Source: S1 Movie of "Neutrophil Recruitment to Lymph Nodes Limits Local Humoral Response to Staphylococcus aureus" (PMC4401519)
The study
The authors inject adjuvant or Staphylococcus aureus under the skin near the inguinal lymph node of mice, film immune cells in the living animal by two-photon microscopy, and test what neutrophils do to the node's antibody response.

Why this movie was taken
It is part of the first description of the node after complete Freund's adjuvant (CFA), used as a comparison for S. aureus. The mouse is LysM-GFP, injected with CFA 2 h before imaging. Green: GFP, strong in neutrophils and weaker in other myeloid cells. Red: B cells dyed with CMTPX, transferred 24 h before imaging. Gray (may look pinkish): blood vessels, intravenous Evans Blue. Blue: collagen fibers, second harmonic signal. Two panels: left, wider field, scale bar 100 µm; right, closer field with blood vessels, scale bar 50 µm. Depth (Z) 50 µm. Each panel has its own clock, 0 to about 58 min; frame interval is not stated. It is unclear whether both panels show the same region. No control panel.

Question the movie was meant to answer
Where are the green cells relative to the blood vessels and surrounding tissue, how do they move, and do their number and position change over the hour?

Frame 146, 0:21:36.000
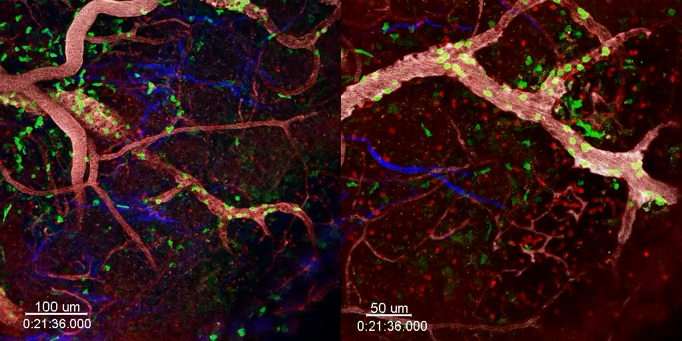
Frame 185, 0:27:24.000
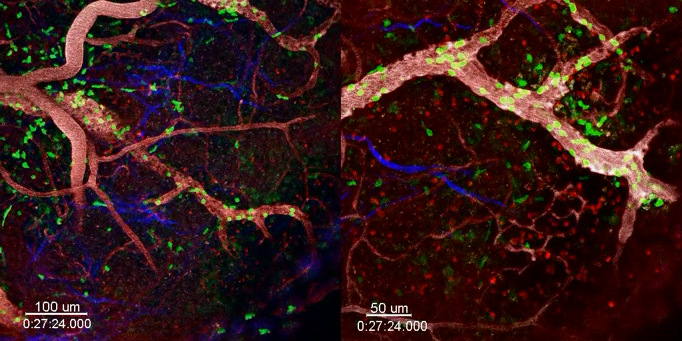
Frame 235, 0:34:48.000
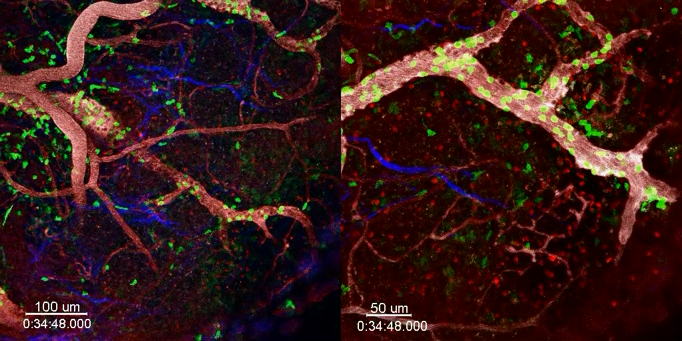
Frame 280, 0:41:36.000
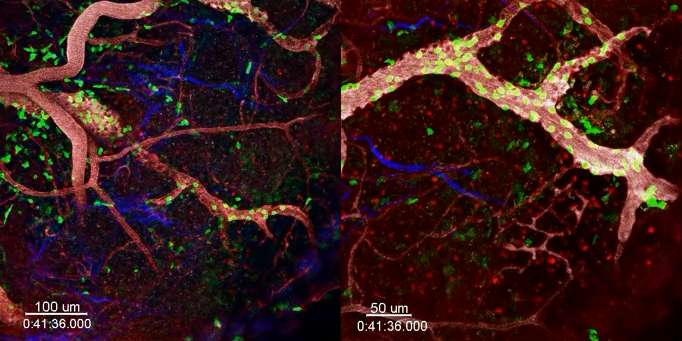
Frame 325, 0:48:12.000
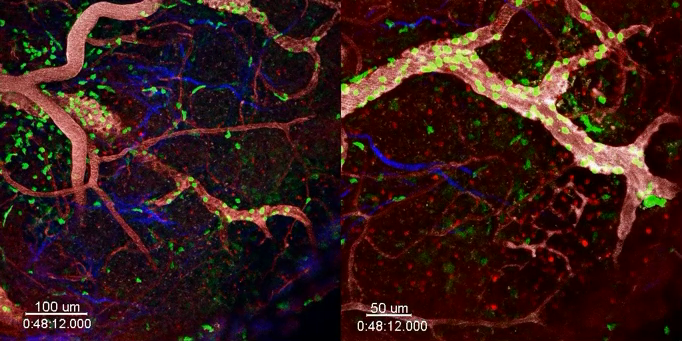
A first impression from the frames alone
A cluster grows over a granular perivascular cell at one apparent exit site. Before any cluster, a bright, branched granular cell already lies in this angle. One GFP-bright cell passes from the lumen edge to curve around it at about 17-19 min. A mass then builds over it, with paler cells overlapping the adjacent lumen, and ends lobed and ragged after about 40 min. The site is fixed while many equally crowded stretches of wall show no outside mass. Known: perivascular macrophages can promote neutrophil exit in inflamed skin. Inference: the granular cell may mark or create an exit hotspot, and may also hold the cells that come out. Depth projection leaves the route unproven.

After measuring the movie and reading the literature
Bright cells pile up outside one vessel fork
In one mouse lymph node after adjuvant, bright immune cells, probably neutrophils, pile up over an hour outside one fork of a vein beside a granular body that was already there; three apparent exits were seen, but the exit route and any role of that body are untested.

First, what is missing: no depth sections, no label for wall, sheath or granular body, and no tracing of luminal cells. Exit and cause therefore cannot be proved here, and the one indirect test of the granular body's role went against it.

The cluster itself is real. A static, whitish, V-shaped granular body sits in the fork from the first frame, without a GFP-bright cell. At frames 112-130 a bright cell changes from pale, as cells look when they overlap the dyed vessel, to pure green, and bends round the granules; it then moves about 13 um off. Two further apparent crossings follow close by, at frames 183-188 and 264-284. Outside green rises from 0 to about 180 pixels, roughly 230 square micrometres. Drift, repeated frames and green threshold do not explain it.

Repeated exit at a preferred site, with cells held just outside, is the likeliest reading (about 65%). Three of 40 wall arcs hold 41% of the late green near the wall, and outside green does not follow luminal crowding. Several measurements limit this. Outside green drops from 34 to 10 pixels at frames 129-161, as the first cell overlaps the vessel again. Pale area fluctuates, and the sum of pale and outside area is not constant. Six arcs on the left and upper wall also gain green, about 22% of the total. The direction of the late column cannot be read.

That the granular body marks or creates the exit is weak. One of 19 granular spots has a large gain and two have small ones; two bodies of similar size and distance from the wall gain nothing. The late mass is centred 4-5 um from the body, so a role in holding cells is not excluded. A second lobed mass in the field formed from cells already in the tissue, so such clusters need not be fed through the wall.

Of four other movies, S5 has a larger mass growing against a vessel 12 h after S. aureus, but its start is not filmed. The others show no clear equivalent in sampled frames.

The paper prints the cluster without comment in Fig 1E and says in general that neutrophils exit vessels. Neutrophil hotspots in node HEV walls were later reported after influenza vaccination, lymphocyte hotspots at HEV dendritic cells, and neutrophil hotspots at mast cells but not macrophages in muscle. What may be new is retention at one HEV fork, from a single site.

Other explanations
Not mutually exclusive.
1. The granular body is a macrophage, mast cell or dendritic cell that creates or marks the exit: about 15%. For: present before, touched by the first cell, late mass centred 4-5 um away. Against: 2 of 2 matched bodies gained nothing; the first cell moved 13 um off; no marker.
2. Small swarm or retention around damage or trapped adjuvant, fed mainly by exit: about 25%. For: lobed, growing, long-lived; the paper shows swarms at laser damage and at bacterial particles. Against: no damage or particle is visible.
3. Fed from tissue or a lymphatic, with the pale cells above or below the vessel: about 25%. For: projection; the field's second mass came from tissue cells; cells at the fork overlap the vessel again after being outside. Against: continuity with the overlapping cells, no arriving stream seen by eye.
4. Drift, focus, display or repeated frames: under 5%. Vessel visibility changes early, but the mass appears later, survives registration and two thresholds, and most wall arcs do not follow.
5. Vessel geometry alone (slow flow in a fork): about 25%. Other forks hold many luminal cells without an outside mass.

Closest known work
Nearest: PMC6881817 (opened in passages): multiple neutrophil hotspots in HEV walls of the mouse popliteal node within about 2 h of influenza vaccination, and later swarms associated with subcapsular sinus macrophages. Same: LysM-GFP, node HEV, local hotspots. Differs: vaccine, node. Left as new: at most, a cluster held outside one HEV fork beside a granular body, n = 1.
PMC9715433 (opened in passages): T and B cells cross the HEV sheath at hotspots that prefer CD11c+ dendritic cells. Differs: lymphocytes.
PMC9672103 (opened in passages): neutrophil hotspots in TNF-inflamed muscle, about 70% within 10 um of perivascular mast cells, no association with macrophages. Differs: tissue; cells identified.
PMC6456621 (opened in passages): three neutrophils leave by one 'hotspot II' after a slow first cell. Differs: tissue; no persistent outside cluster in the passages read.
PMC4097073 (Abtin 2014, perivascular macrophages in skin infection): could not be opened; known only through citations in the papers above.
PMC8437435, PMC10503216: search openings only; endothelial protrusions and ICAM2 in hotspots.

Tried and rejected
Frame repeats and drift: removed or corrected; the result stays. Green threshold: two alternatives, same rise. Luminal crowding as cause: rho = 0.00 over 40 arcs. Granular bodies as general attractors: 1 of 19 spots with a large gain, 2 with small gains, matched ones none. Null for the fork disk: 129 px is at the 99th percentile of 600 random wall points, but some of these overlap the cluster itself, so this is weak. Engulfment of the granules: whitish pixels fall from about 20-33 early to 5-7 late, but bright green can hide them and dots persist at the edge. Conserved transfer of area from lumen to outside: rejected, the sum is not constant. Only mass in the field: rejected.

